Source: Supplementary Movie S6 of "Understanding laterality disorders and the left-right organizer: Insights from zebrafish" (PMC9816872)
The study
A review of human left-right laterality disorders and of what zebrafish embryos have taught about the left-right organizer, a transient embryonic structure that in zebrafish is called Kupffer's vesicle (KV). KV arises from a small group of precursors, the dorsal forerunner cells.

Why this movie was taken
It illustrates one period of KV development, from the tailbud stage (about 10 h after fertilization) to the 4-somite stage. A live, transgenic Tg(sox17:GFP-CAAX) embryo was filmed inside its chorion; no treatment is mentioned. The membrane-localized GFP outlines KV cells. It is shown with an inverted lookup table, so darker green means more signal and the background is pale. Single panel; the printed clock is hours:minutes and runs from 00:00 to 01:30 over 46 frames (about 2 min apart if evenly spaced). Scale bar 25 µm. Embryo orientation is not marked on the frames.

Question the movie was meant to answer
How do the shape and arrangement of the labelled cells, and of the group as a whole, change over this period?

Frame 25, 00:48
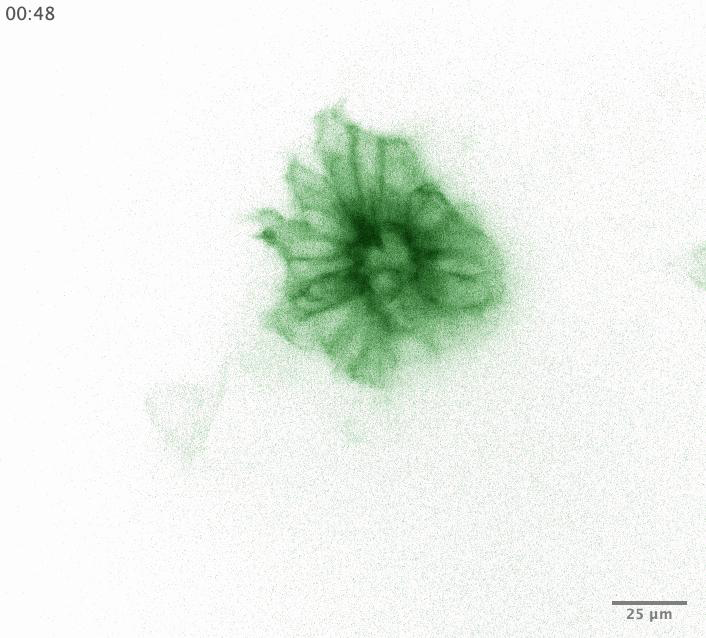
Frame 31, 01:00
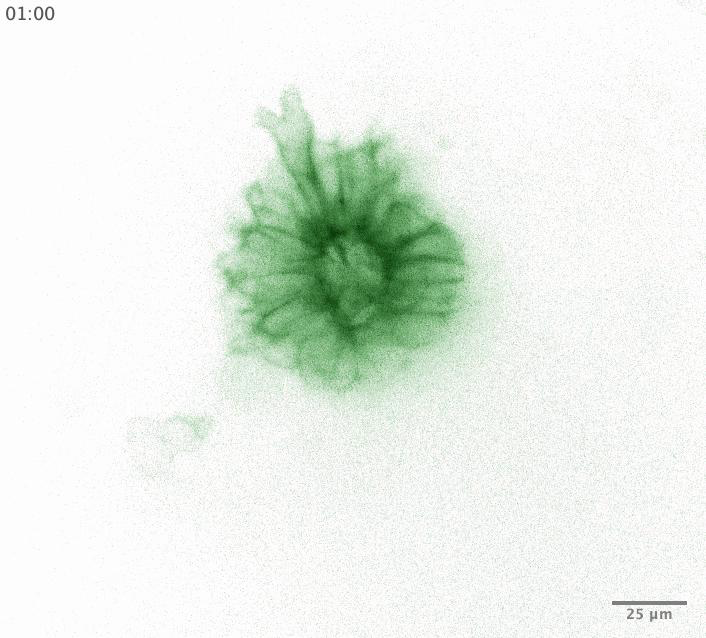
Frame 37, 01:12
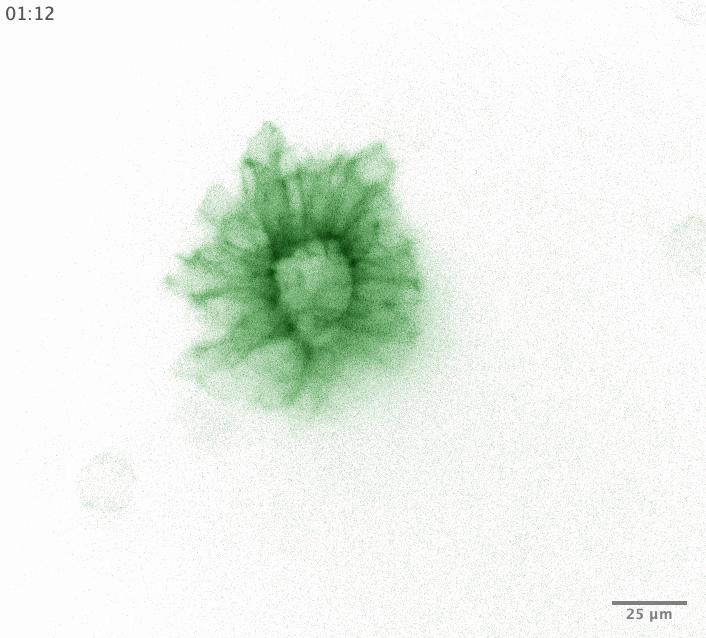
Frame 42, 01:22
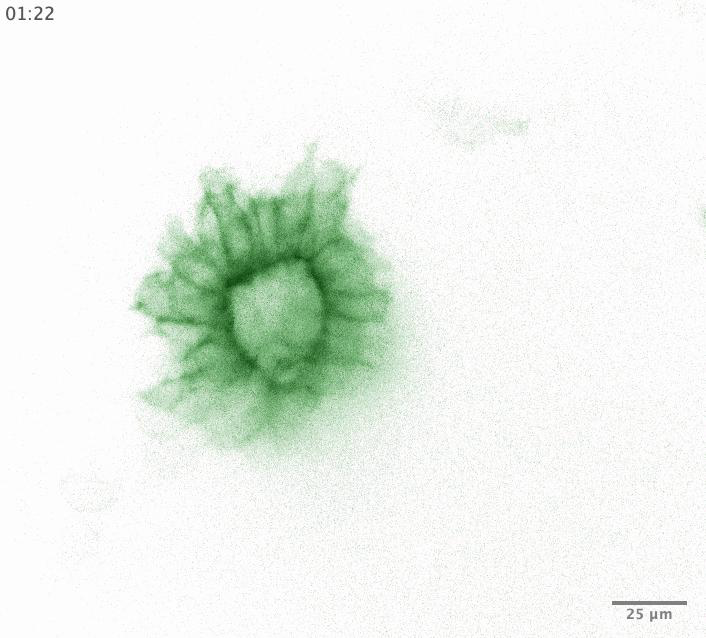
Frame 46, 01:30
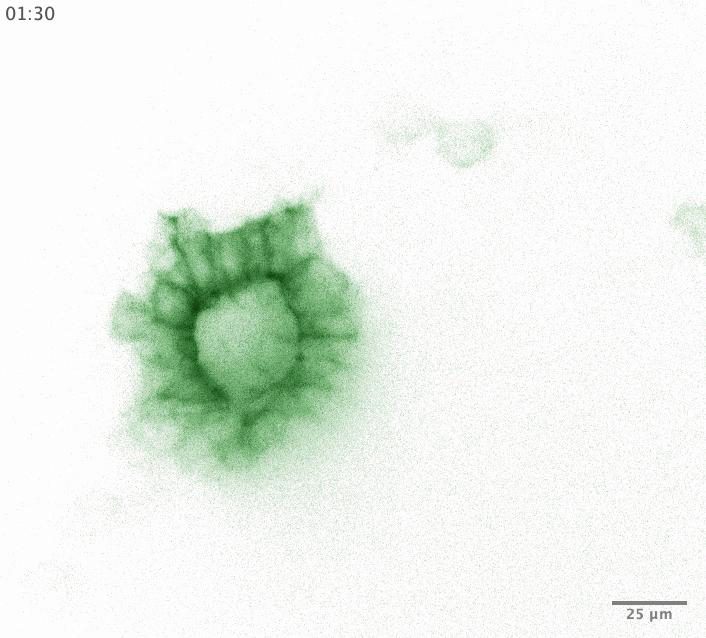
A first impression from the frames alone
The cluster moves away from one separate cell while keeping pace with another, so uniform embryo drift is not enough. Seen: the separate cell that appears at 01:16 stays almost in place until 01:30, while the cluster travels roughly 20 µm. Their spacing grows by roughly 15 µm (approximate, read from the contact sheets). The dividing cell on the other side keeps a nearly constant distance from the cluster. Another cell, at the edge of the field and seen intermittently from about 00:46, also shows little net movement, but its identity over time is uncertain. The cluster's displacement also speeds up, with about half of its roughly 80 µm occurring after 01:00. Inference: rigid drift should move all three together, so at least part of the motion is tissue shear, tailbud movement carrying the vesicle, or active crawling by the cell that appears stationary. This qualifies the earlier drift explanation.

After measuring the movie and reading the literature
Vesicle outruns neighbouring cells, as already known
The forming left-right organ of a zebrafish embryo moves faster than nearby cells, but the one cell that seemed to stay behind is carried the same way, at roughly 55-85% of the organ's speed once its whole outline is in view.

Limits first. Movie S6 has no tissue reference, so the cause of any relative motion cannot be tested in it, and only one separate cell (1 of 1) has a whole outline, for three frame steps.

Kupffer's vesicle forms while the axis lengthens, so its travel is expected. It covers 82.7 µm, 38.9 µm of it by 01:00, and its speed climbs from 0.48 to 1.75 µm/min. The growth in spacing to the upper cell, about 15 µm between frames 39 and 46, also reproduces.

'Stationary' does not. At 01:16 the cell is a faint patch; other parts then appear and the cell rounds up, so its early centroid is not a whole-cell position. In frames 43-46 it moves in the cluster's direction. Its right and lower edges give 0.75-0.83 of the cluster's speed, all four edges about 0.55-0.6, template matching about 0.6-0.83. It lags in every measure but is carried along. The field-edge 'cell' is three separate appearances. The dividing cell nearly keeps pace before division; the mean of its daughters lags.

Movie S4 shows surrounding tissue. My first comparison sampled bands overlapping the vesicle; the corrected one finds the vesicle faster than tissue in 25 of 25 windows, with tissue at 0.77 of its speed nearby, falling to 0.44 far away. In-plane rigid motion fitted to the tissue under-predicts the vesicle in 25 of 25 windows. Against a strong claim, a smooth curved flow nearly predicts it (0.89; clearly faster in 17 of 25), so its excess over local flow is small. Tilting of the embryo and mixed depths remain possible. This is one embryo.

The conclusion that uniform in-plane drift is not enough is therefore supported in S4 and consistent with S6. Tissue shear, tailbud movement, tilt and active crawling are not separated; nothing shows the cell crawling against the flow.

The source review already says the vesicle moves posteriorly and faster than surrounding tailbud cells, citing Erdemci-Tandogan 2018 and Sanematsu 2021, and re-centres Movie S7 for this motion. I could not open those two papers. Figures 4 and 5 show no motion. The 2018 eLife paper describes the vesicle advancing towards the tailbud by convergent extension, and endoderm is known to migrate. Only the slightly earlier stage is new, on two embryos.

Verdict: real relative motion, no stationary cell, an ordinary and already known cause most likely.

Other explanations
1) Active crawling of the upper endodermal cell against the flow: about 10-15% as a contributor. For: shape changes, trailing left/top edges that lag, migratory endoderm. Against: no whole-outline motion opposite to the cluster.
2) Rigid embryo motion alone: about 10-15%. In-plane rigid motion fails in S4 (25 of 25 windows), but tilt/rolling of a sphere in the chorion gives smooth unequal projected speeds and is not excluded in either movie. So the first reader's 'rigid drift should move all three together' is not strictly valid in 2D.
3) Parts or several cells passing through focus: very likely for the field-edge object and frames 39-42 of the upper cell; inflates the 15 µm; does not remove the lag in frames 43-46.
4) KV propelling itself: not testable, under 5%.
5) Centroid bias from cluster shape: unlikely, template, centroid and edges agree in direction and roughly in size.

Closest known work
PMC9816872 (source, passages opened) is the nearest opened paper: KV moves faster than surrounding tailbud cells. Same: relative motion of KV and neighbours. Differs: remodelling stage and tailbud cells; here tailbud to 4 somites and isolated sox17 cells. Erdemci-Tandogan 2018 and Sanematsu 2021: known only through this review; not found in the open collection, and a guessed id was unavailable. PMC5800858 (opened, passages): KV 'advances towards the tailbud via convergent extension movements'; no relative-motion data in the passages read. PMC5450312 (opened, passages): endodermal cells spread by random walk, then converge to the midline; no comparison with KV. Left as new: only the slightly earlier stage, from one embryo per movie.

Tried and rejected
Intensity centroid of the upper cell: rejected, x jumps between about 460 and 513 px as parts appear. Right/lower edges alone (0.75-0.83): kept but judged too favourable, since left/top edges move less. First S4 comparison: its 110-200 px bands overlapped KV itself (radius 103-125 px), inflating near-tissue speed to 0.75-0.9; replaced by a check. In a check block matching on KV returned 14.3, 14.6, 19.9, 27.3 against 13.9, 14.3, 23.6, 28.1 by centroid, so the method finds a known motion, with an underestimate in one window. S4 speed is not monotonic: 8.6-16.6 px per window early, peak 33.6, last window 22.5. One script returned no output, rerun as a check. Automatic segmentation of the left cell after division merged with haze in several frames, so daughters were placed by eye. Tracking a small spot near the cluster was abandoned.

